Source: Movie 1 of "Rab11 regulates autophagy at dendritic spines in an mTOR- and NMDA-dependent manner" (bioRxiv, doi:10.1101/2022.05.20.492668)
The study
The authors use cultured rat hippocampal neurons to examine Rab11, a small GTPase associated with recycling endosomes, in dendritic spines, and test how it relates to mTOR kinase activity, NMDA receptor stimulation and autophagy.

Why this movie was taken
It belongs to a live assay of Rab11a in dendritic spines. Neurons from rat embryos, grown about three weeks in culture, were transfected with GFP-Rab11a (green, labelled Rab11) and RFP (magenta), which fills the cell and shows its shape, including dendrites and spines; overlap looks white. One panel, labelled "not treated": no mTOR inhibitor. Whether this is a control cell or a recording before treatment is not stated. Spinning-disc confocal, 63x objective, 37°C, the day after transfection; the methods give 300 ms per frame for 1 min. The printed clock runs from 0 to 59 s. Printed scale bar 20 µm. White arrowheads mark example spines chosen by the authors.

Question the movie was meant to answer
Where is the GFP-Rab11a signal in the dendrites and spines of an untreated neuron, and what, if anything, does it do there over one minute?

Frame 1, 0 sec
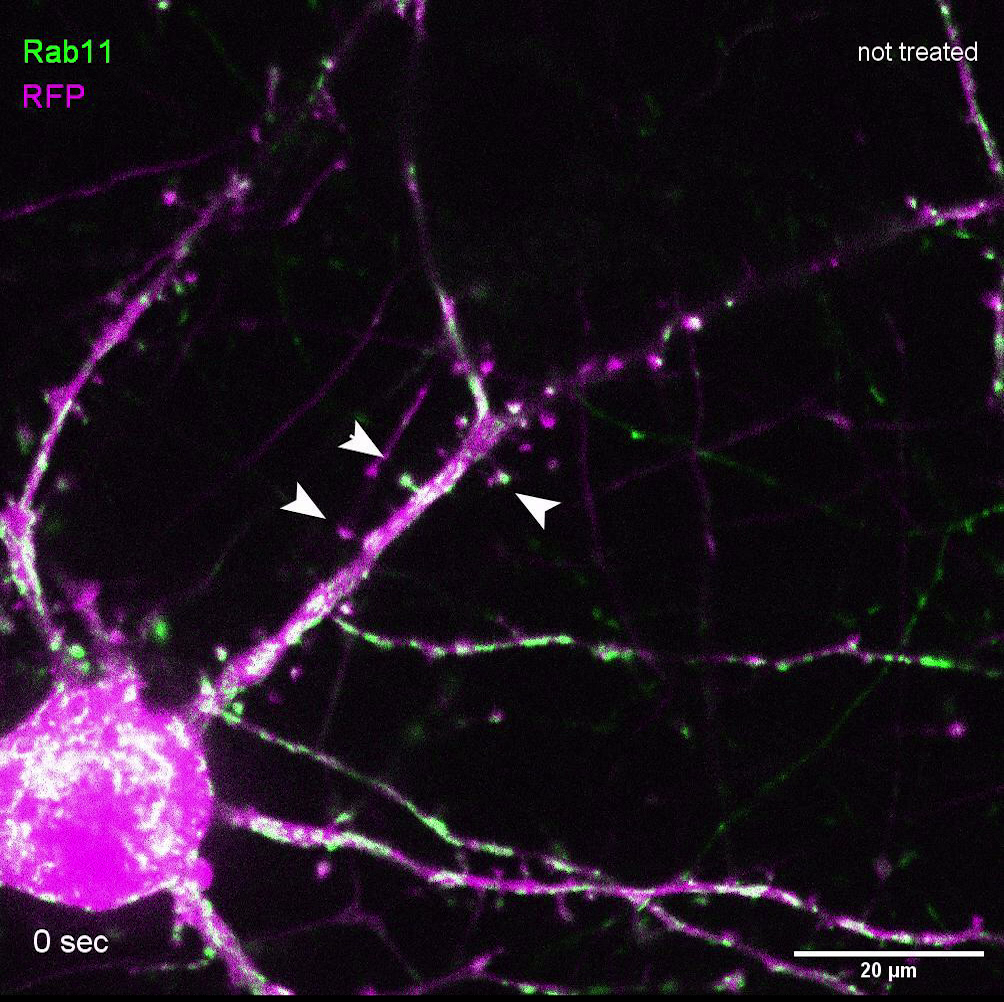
This transfected hippocampal neuron carries its recycling system through the cell body, several dendrites and many of the spines that, in such cultures, usually receive excitatory synapses. RFP fills the cytoplasm and outlines these compartments, while GFP-Rab11a reports the membranes that recruit it. From other work, GTP-bound Rab11 sits on recycling endosomes and, through effectors and motors such as myosin V, helps return internalised cargo, including AMPA receptors, to the plasma membrane. Endosomes travel along dendritic shafts mainly on microtubules, and enter spines largely on actin. The recording asks which spines hold Rab11a without mTOR inhibition, and whether that changes within a minute.

At 0 s, Rab11a is already distributed through the neuron. In the soma it forms a patchy network around a region with RFP but little Rab11a, probably the nucleus, with small spots along the cell edge. Dendrites contain elongated patches and puncta, as expected for tubulovesicular endosomes. Spines differ: the two marked on one side of the main dendrite show mostly RFP, whereas the one marked opposite has clear Rab11a in its head, as does an unmarked neighbour. Recycling membrane therefore seems to occupy only some spines at this instant. One frame cannot distinguish resident endosomes from passing ones, and overexpression may enlarge the Rab11a pool.

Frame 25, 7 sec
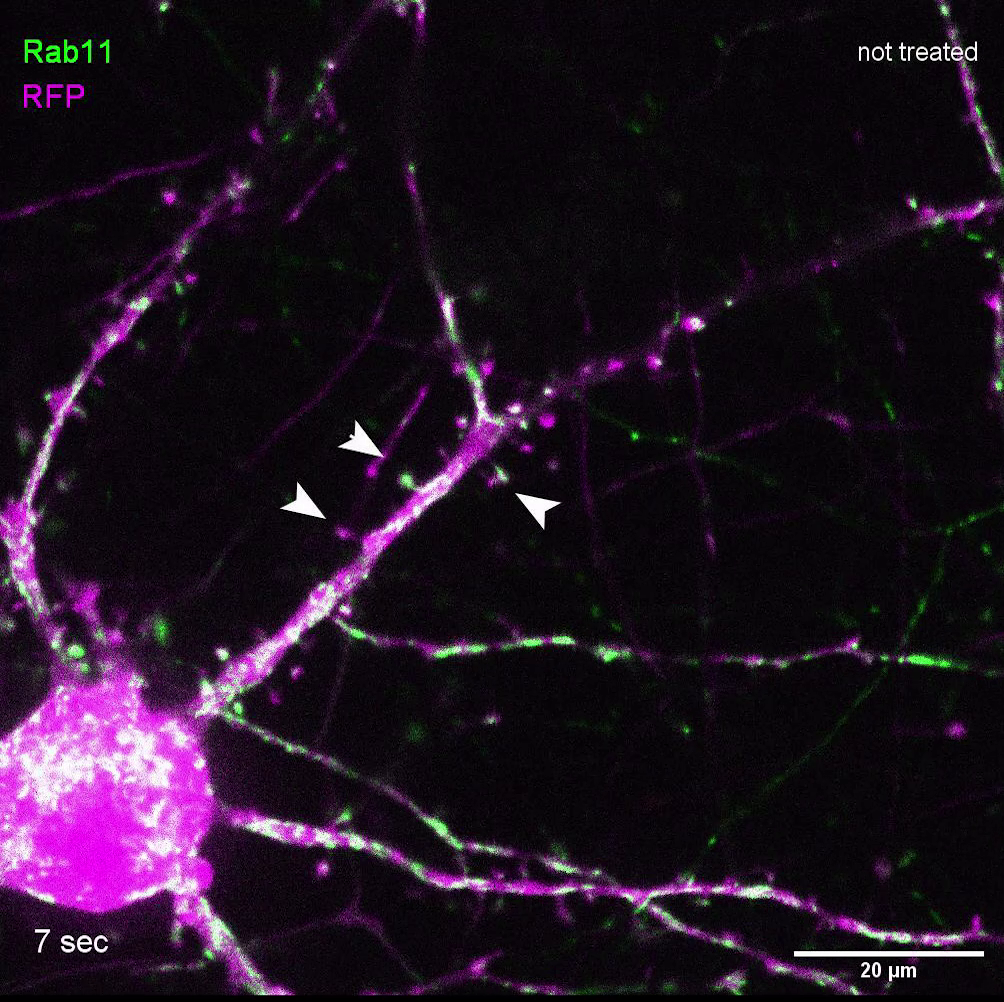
Over these seven seconds, Rab11a membranes rearrange within the dendritic shafts while the marked spines largely keep their Rab11a content. RFP shows nearly unchanged dendrites and soma, so whole-cell movement does not explain the shifting Rab11a pattern. Along the thick main dendrite, patches change spacing and shape. In the thin branch leaving it, separate spots give way to a longer continuous stretch, while the patch farther out stays in place. This probably reflects microtubule-motor transport mixed with tubule stretching and pauses, though carriers in the thick shaft are too crowded to follow. One can be followed in a thin, RFP-poor process leaving the fork region, probably an axon: it separates from a stationary spot, runs about 4 µm outward between 1 and 2 s, then pauses. A run above 1 µm per second points to motor transport.

The two marked spines on one side still show mainly RFP. In the opposite marked spine, Rab11a begins as a compact body in the head and by 2 s stretches toward the shaft into the neck, with the total signal hardly changed; the membrane is mobile inside a spine whose RFP keeps its shape. The unmarked neighbour retains Rab11a. Retention favours a pool that stays for at least several seconds over brief passage, perhaps held by actin and myosin V; exchange of molecules or vesicles could still occur unseen.

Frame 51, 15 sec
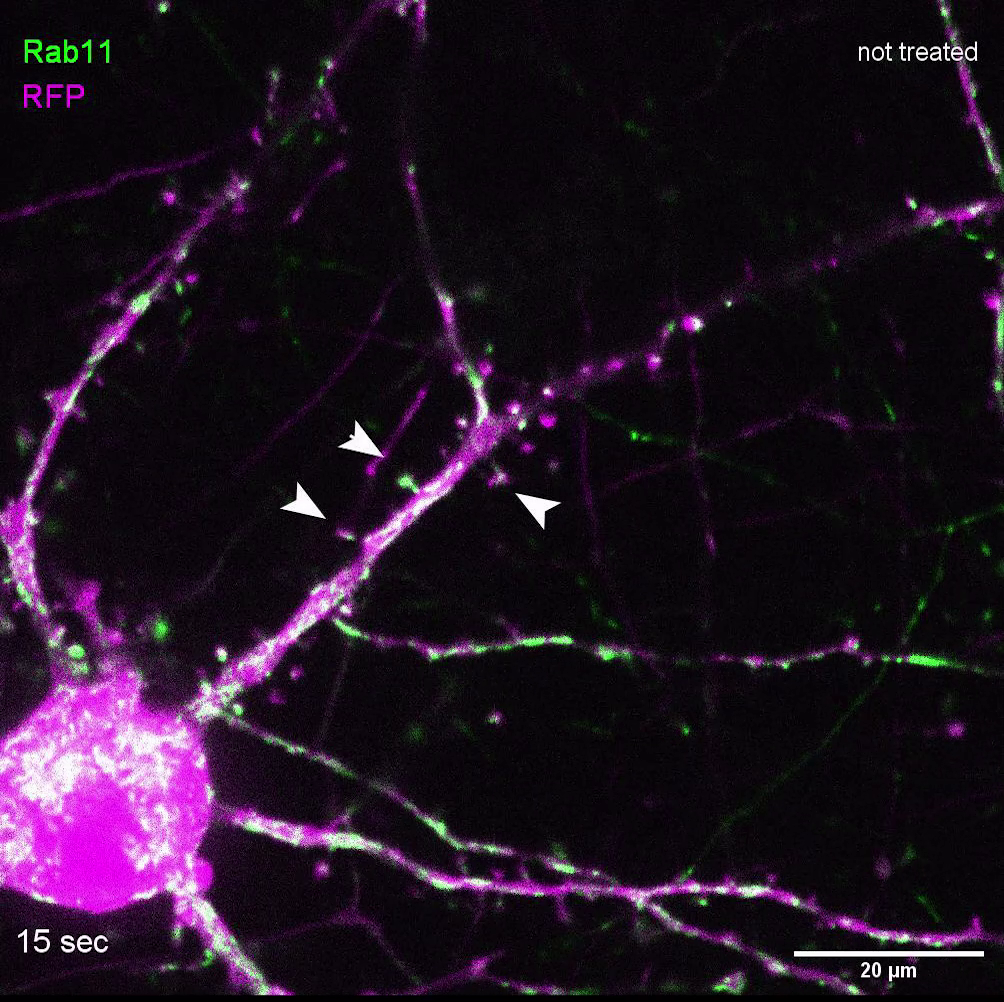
Rab11a membranes now move out of one marked spine and into another, so spine occupancy can change within seconds without mTOR inhibition. The opposite marked spine changes first. Between about 8.4 and 9 s its bright Rab11a body disappears, leaving a dimmer signal in the head and a thin one in the neck, while RFP keeps the head outlined. The retained pool inferred earlier was therefore held for some eight seconds and then released abruptly. Withdrawal through the neck fits the earlier stretching toward the shaft, but fusion or dispersal cannot be excluded.

The marked spine closer to the soma showed mainly RFP until about 12 s. At 13 s Rab11a bulges from the shaft at its neck, then lies in the neck, and by 15 s it reaches the spine head. This stepwise order favours a carrier entering from the shaft, probably passing from microtubules to actin; in hippocampal neurons myosin V helps bring Rab11 endosomes to the synaptic membrane (PMC6129582).

Rab11a also fades from a protrusion on another dendrite near the soma at about 14 s, perhaps returning to the shaft. The carrier in the thin RFP-poor process runs back toward its stationary spot at 8–9 s, so transport there is bidirectional. The unmarked neighbour keeps its Rab11a and the other marked spine remains mostly without it. Whether cargo reaches the plasma membrane is not visible.

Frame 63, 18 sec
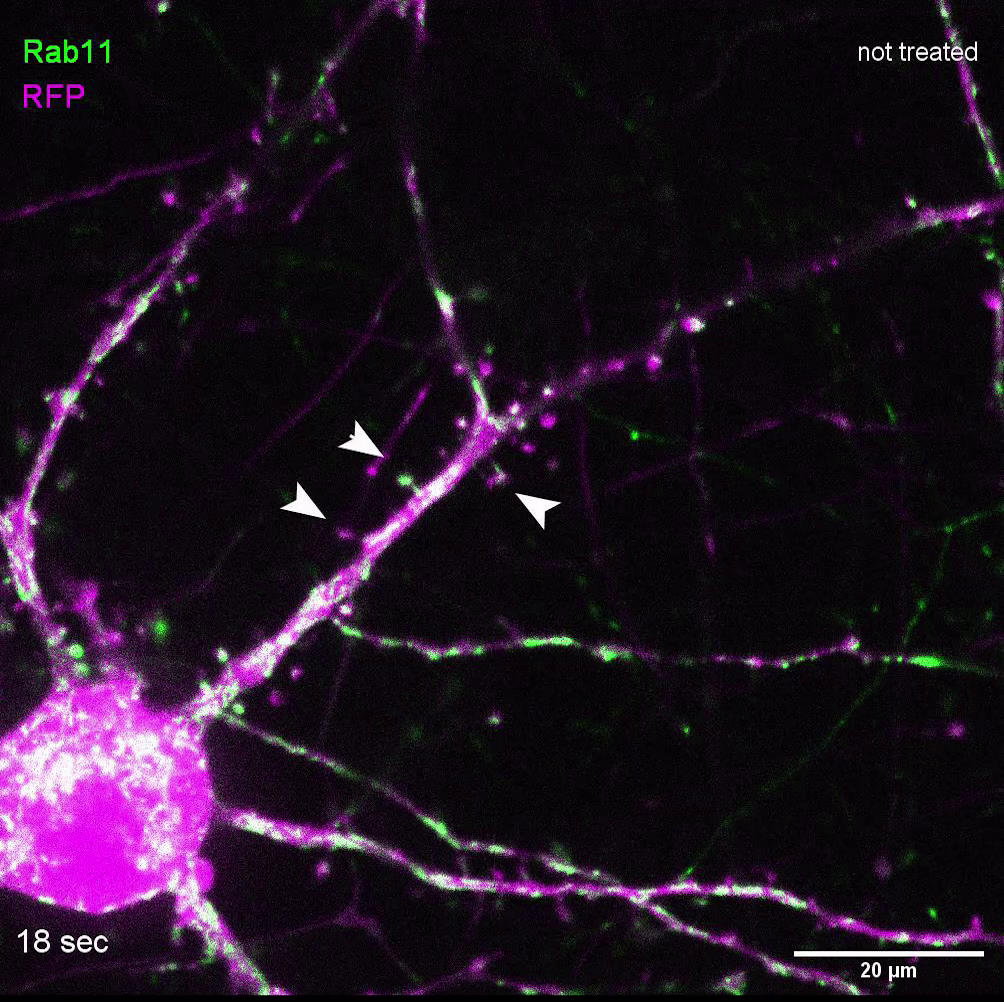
The marked spine nearer the soma gives up the Rab11a it had just acquired, so this was a visit of about three seconds rather than delivery of a lasting endosome. Rab11a still lies in the spine at 15 s, is concentrated on its shaft-facing side early in the 16th second, then is gone, and it has not returned by 18 s. RFP keeps the head outlined throughout. This order favours withdrawal through the neck into the dendrite, although dispersal of the carrier or a slight focus change could look similar. Fusion with the spine membrane is less likely but cannot be excluded without a cargo reporter.

The unmarked neighbour keeps Rab11a in its head as the extension toward the shaft shortens, so that pool is longer-lived. Shaft membranes keep rearranging: a compact patch in the dendrite beyond the soma spreads into a longer stretch, probably by motor-driven movement or tubulation, while patches in the thin side branch barely move.

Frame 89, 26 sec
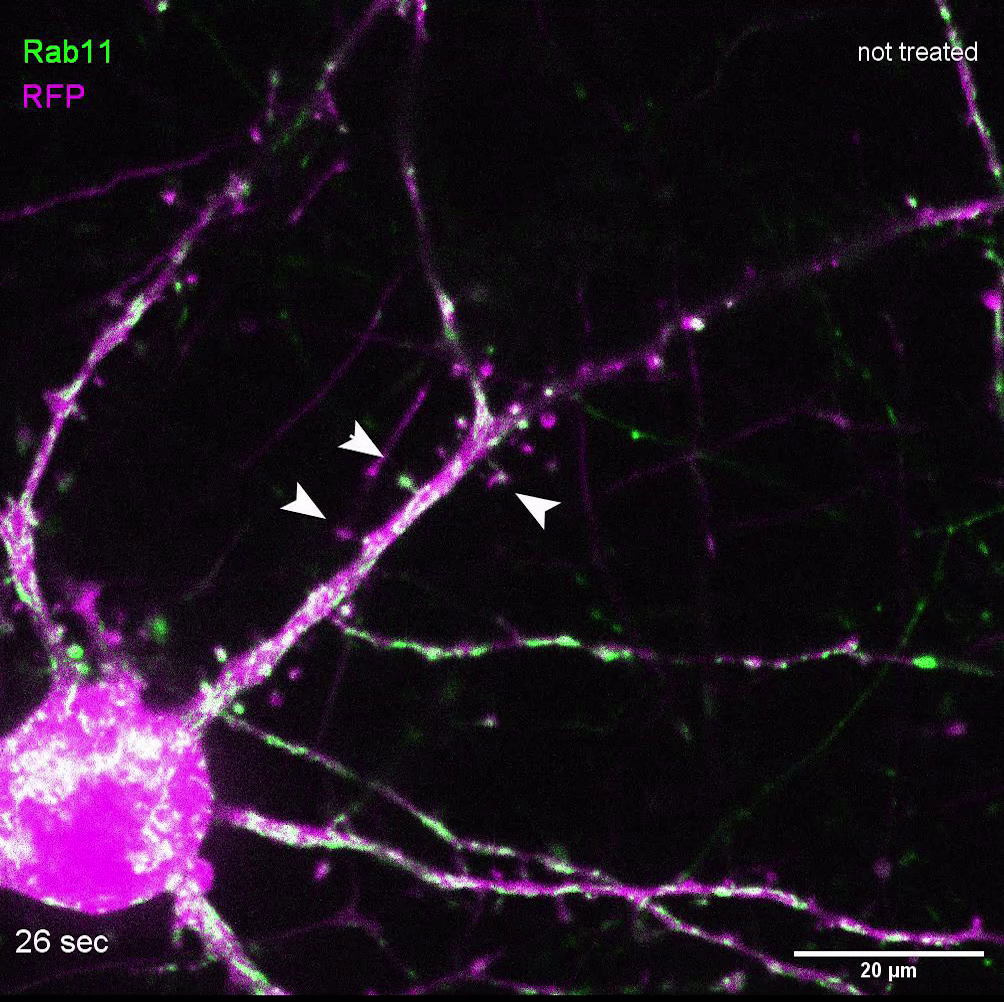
Rab11a membranes stay mobile, but the three marked spines take up no lasting new pool over these eight seconds. The one nearer the soma and the other on its side remain mainly RFP-filled, although by 25 s a compact Rab11a spot sits at the shaft edge where the former's neck begins, perhaps a carrier waiting there. The opposite one keeps a dimmer Rab11a signal, roughly half of its starting level, in its head and at first also in its neck, so its release was partial. The unmarked neighbour still holds Rab11a in its head, which strengthens the case for a longer-lived pool there.

Exchange continues elsewhere. The protrusion near the soma, empty of clear Rab11a for about five seconds, regains it at 20–22 s; the signal then lengthens and shortens but is still present at 26 s. This fits re-entry from the shaft, though small focus shifts could contribute.

In the soma, an elongated Rab11a structure appears by 22 s at the base of a dendrite and persists to 26 s, probably a recycling tubule. Beyond the fork of the main dendrite, a compact patch spreads along the shaft, consistent with motor-driven stretching or separation of clustered carriers.

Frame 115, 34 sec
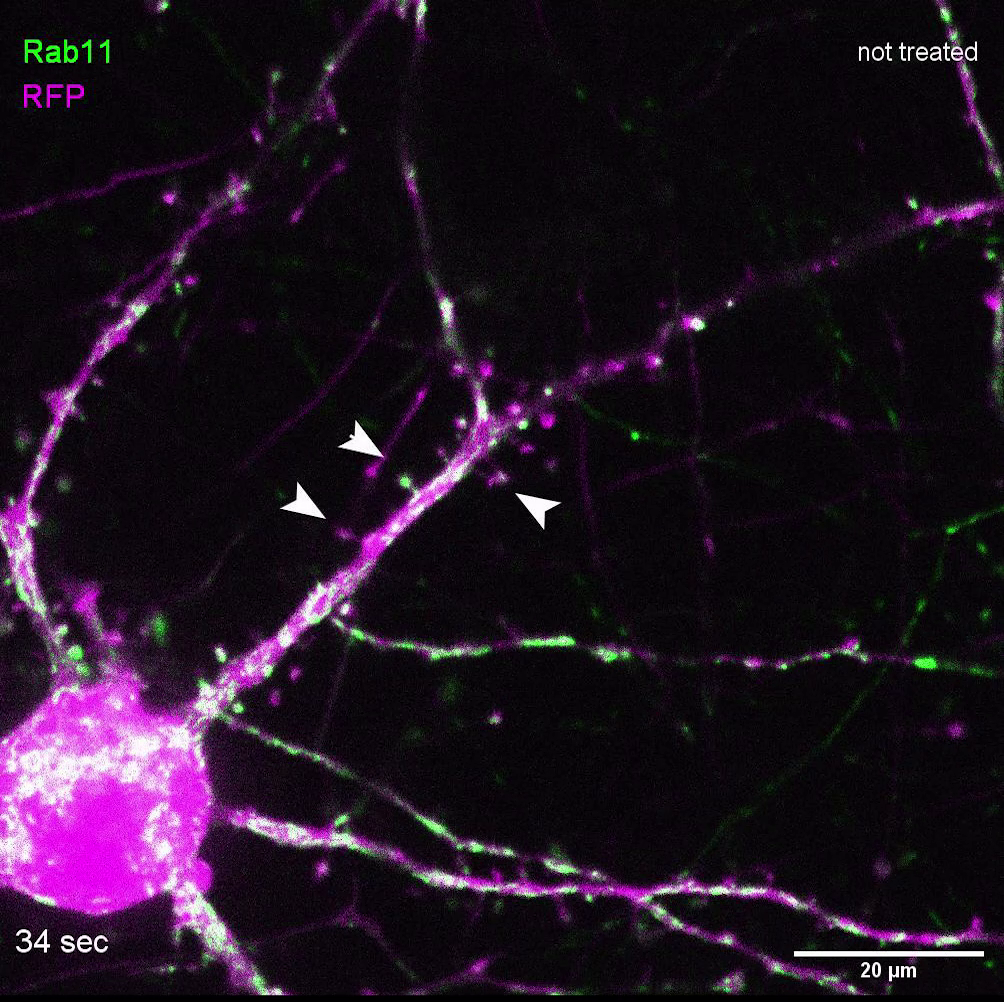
Recycling membrane keeps redistributing along the dendritic shafts, and one carrier starts into a marked spine without reaching its head. At the spine nearer the soma, the Rab11a spot at the neck base pushes into the start of the neck at about 28–29 s and is gone by 30 s, while the RFP-filled head stays without it. This resembles a failed or aborted entry, compared with the earlier visit. The shaft beneath then loses much of its Rab11a and stays mainly RFP-filled to 34 s, while neighbouring stretches keep theirs. Carriers have probably moved along microtubules out of this segment, which may briefly limit local supply; one such coincidence cannot show that supply controls entry.

The opposite marked spine loses the thin Rab11a signal in its neck at about 28 s but keeps a dimmer pool in its head. The protrusion near the soma keeps a weak, shifting Rab11a signal that brightens into a compact spot by 34 s. The unmarked neighbour still keeps Rab11a in its head, consistent with a more stable pool. In the thin side branch, patches lengthen nearly in place, suggesting tubule stretching or separation of clustered carriers more than long-range transport.

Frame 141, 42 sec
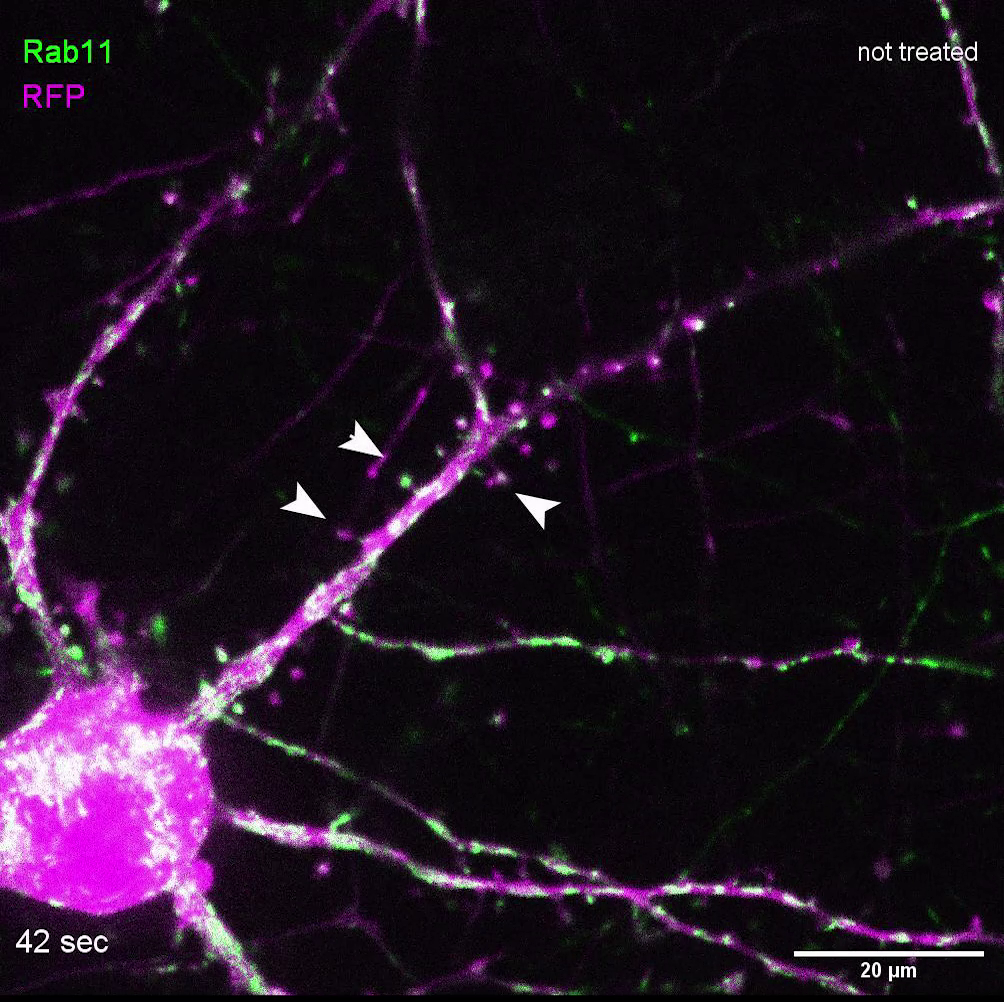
Recycling membrane continues to spread and regroup in the dendrites, but the marked spines gain no substantial pool. Both on one side remain mainly RFP-filled, though at about 41 s a short Rab11a extension reaches from the shaft to the neck base of the one nearer the soma. The opposite one keeps its dimmer head pool. Beside it, from about 40 s, Rab11a starts to extend off the shaft into a separate thin protrusion that holds little RFP, probably a filopodium or a very thin spine; this is new membrane leaving the shaft, but not into the marked head. The unmarked neighbour still holds Rab11a in its head while the signal linking it to the shaft weakens, so the head pool does not seem to depend on continuous supply; molecular turnover would be invisible.

In the protrusion near the soma, Rab11a changes from a compact spot to an elongated signal joined to the shaft by about 39 s and stays so to 42 s. A tubule or several carriers probably now extend along it.

Far out in the thin side branch, a compact patch thins from about 38 s and becomes a dimmer, beaded stretch by 42 s, suggesting motor-driven dispersal or tubulation after a long pause, with focus a lesser possibility. The somatic network also regroups around the probable nucleus.

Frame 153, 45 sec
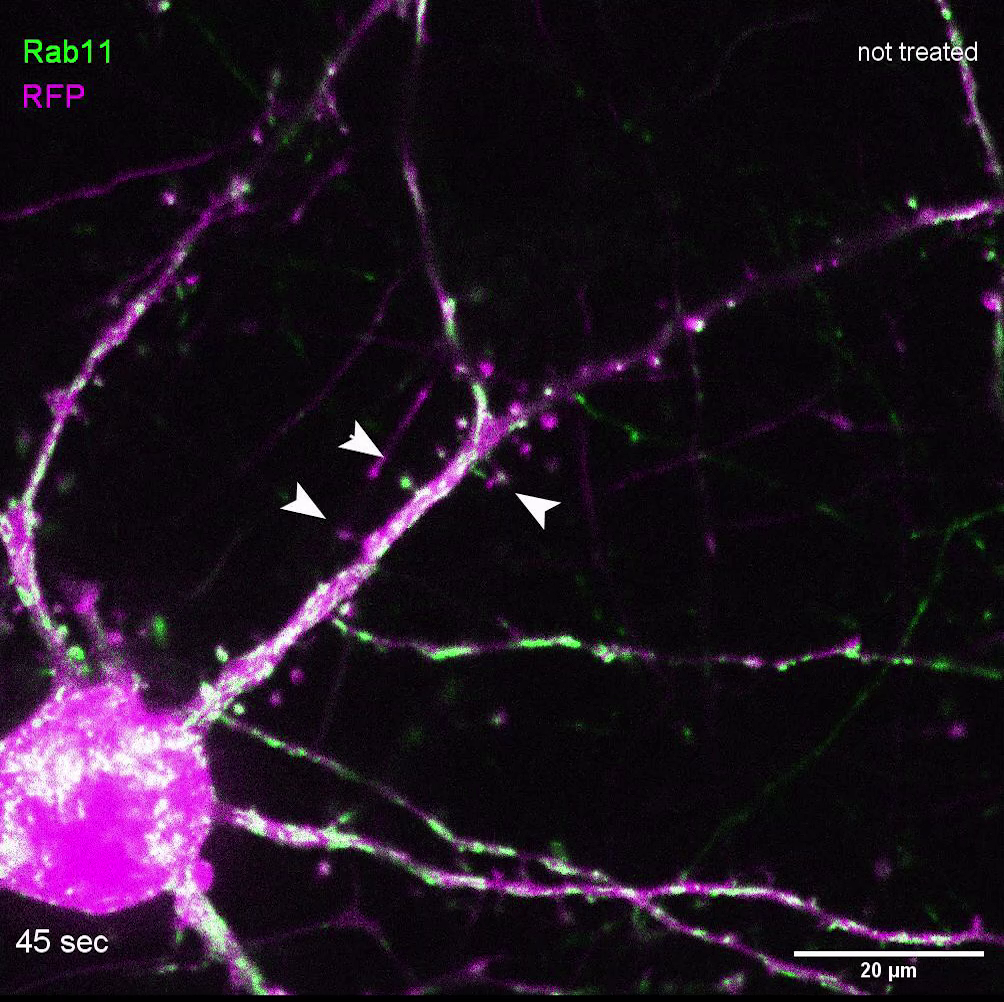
Recycling membrane gathers at the fork of the main dendrite while the marked spines take up no clear new pool. At 42 s, only small Rab11a patches join the base of the upper branch to the parent shaft. By 45 s, a continuous curved Rab11a stretch follows that base into the parent shaft, while the RFP-filled branch keeps its shape. A tubule or a train of carriers is probably crossing the branch point along microtubules, but its direction is not resolved, and a small focus shift could contribute.

The two marked spines on one side still show mainly RFP, and the opposite one keeps its dimmer head pool. In the thin, RFP-poor protrusion beside it, the Rab11a signal has strengthened into a short rod about 1.5 µm long, so membrane enters one protrusion while the spine next to it does not refill. The unmarked neighbour retains its Rab11a. In the protrusion near the soma, Rab11a shortens back to a spot but remains. Rab11a supply nearby therefore does not by itself ensure that a spine fills.

A new Rab11a carrier also appears at the fork end of the thin RFP-poor process at about 43 s and stays almost still until 45 s, probably paused before transport.

